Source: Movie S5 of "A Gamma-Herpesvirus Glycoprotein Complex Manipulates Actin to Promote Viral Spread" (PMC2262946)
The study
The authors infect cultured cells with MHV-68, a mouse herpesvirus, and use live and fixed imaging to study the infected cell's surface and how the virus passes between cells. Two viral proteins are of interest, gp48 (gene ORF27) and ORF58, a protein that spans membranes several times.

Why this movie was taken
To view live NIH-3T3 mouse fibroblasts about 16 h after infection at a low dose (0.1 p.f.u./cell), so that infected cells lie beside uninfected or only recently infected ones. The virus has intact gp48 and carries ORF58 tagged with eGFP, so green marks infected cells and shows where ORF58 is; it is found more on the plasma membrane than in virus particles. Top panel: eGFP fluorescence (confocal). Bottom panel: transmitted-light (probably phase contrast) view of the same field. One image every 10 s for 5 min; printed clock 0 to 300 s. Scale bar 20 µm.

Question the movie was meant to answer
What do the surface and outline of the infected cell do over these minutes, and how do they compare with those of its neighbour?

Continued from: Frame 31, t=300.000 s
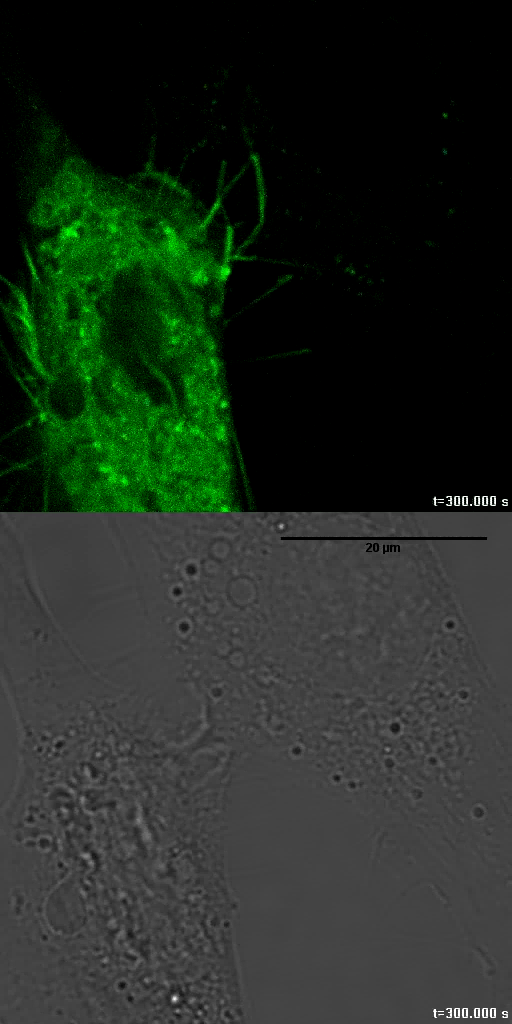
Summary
The infected fibroblast makes the viral membrane protein ORF58-eGFP, which marks its internal membranes and cell surface, including long processes over the neighbour and into the gap. Those processes stay long while the cortex beneath them spreads and withdraws in cycles of about 90 s. The flank is furthest out at about 60–70, 130–160 and 220–250 s, and furthest in at about 20, 100, 190–200 and 280 s; its edge travels 1–2 µm. Actin assembly and cortical contraction probably drive these cycles. The upper margin builds a ridge, and transmitted light shows folds that bend, curl and vanish, as in ruffling.

The foot of the longest process slides by 1–2 µm in 20–40 s. Its stalk kinks when slack (100 s) and straightens under tension (170, 240 s), suggesting a held far end. That hold is not rigid: the branch point follows partly, by 0.8 µm at 180–200 s, and shifts about 1.5 µm over five minutes. The process shows no clear net growth, and no virus transfer is seen.

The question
The movie answers partly. The infected cell's surface is dynamic and carries long, branched, ORF58-lined processes throughout. The neighbour is not simply quiet. Its far lower edge forms a hook in the first 70 s and folds more than 10 µm along their contour from 190 s, clearest at 240 s, more than 20 µm from the infected flank and without ORF58; these are probably its own ruffles. A fold at 40 s beside the contact also lacks ORF58. The clearest difference is therefore the infected cell's long processes and persistent cycling; ruffling itself may be shared.

The comparison is uneven because the unlabelled neighbour's fine processes would be hard to see, folds at the overlap have uncertain ownership, and focus drifts. This movie has one cell pair and no control. In companion movies a gp48-deficient infection shows few such processes and another gp48-positive infection many, which fits a viral contribution but rests on few cells.

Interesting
First, the cortex cycles with a period near 90 s, the foot and flank moving together. Fibroblast edges in other work also cycle, with protrusion and retraction phases of about 80 s each (PMC4766498), so the rhythm may be ordinary cell behaviour acting on virus-made processes. I am fairly sure of the rhythm, though only three to four cycles fit in the movie. An actin reporter, Arp2/3 or myosin inhibitors and labelled uninfected cells would test it.

Second, the processes behave like tubes that zip and unzip. The lower stalk's loop opens by 80 s, closes by 150 s and reopens by 180 s; a gap-side fork moves about 3 µm toward the cell and its arms merge by 300 s; and a spike on the foot lengthens from about 3 to 4.5 µm. In axons, adhesion and tension set such zippering (PMC5478281). I am fairly sure of the rearrangement, less of the cause. Super-resolution imaging with membrane and actin markers could distinguish zipping from actin-driven sliding.

Third, two links to the neighbour may exist. One gap-side process continues through a bead as a label-free fibre to the neighbour's margin, and its ORF58 reaches the bead from 190 s. A side strand runs about 9 µm along the neighbour's edge by 150 s, almost to a bright spot beside a droplet at 260 s. Either could be a bridge or a route for virions, but focus affects how far the label shows, so my confidence is low. Labelled capsids, a neighbour membrane marker and correlative electron microscopy would show whether they make contact or carry virus.

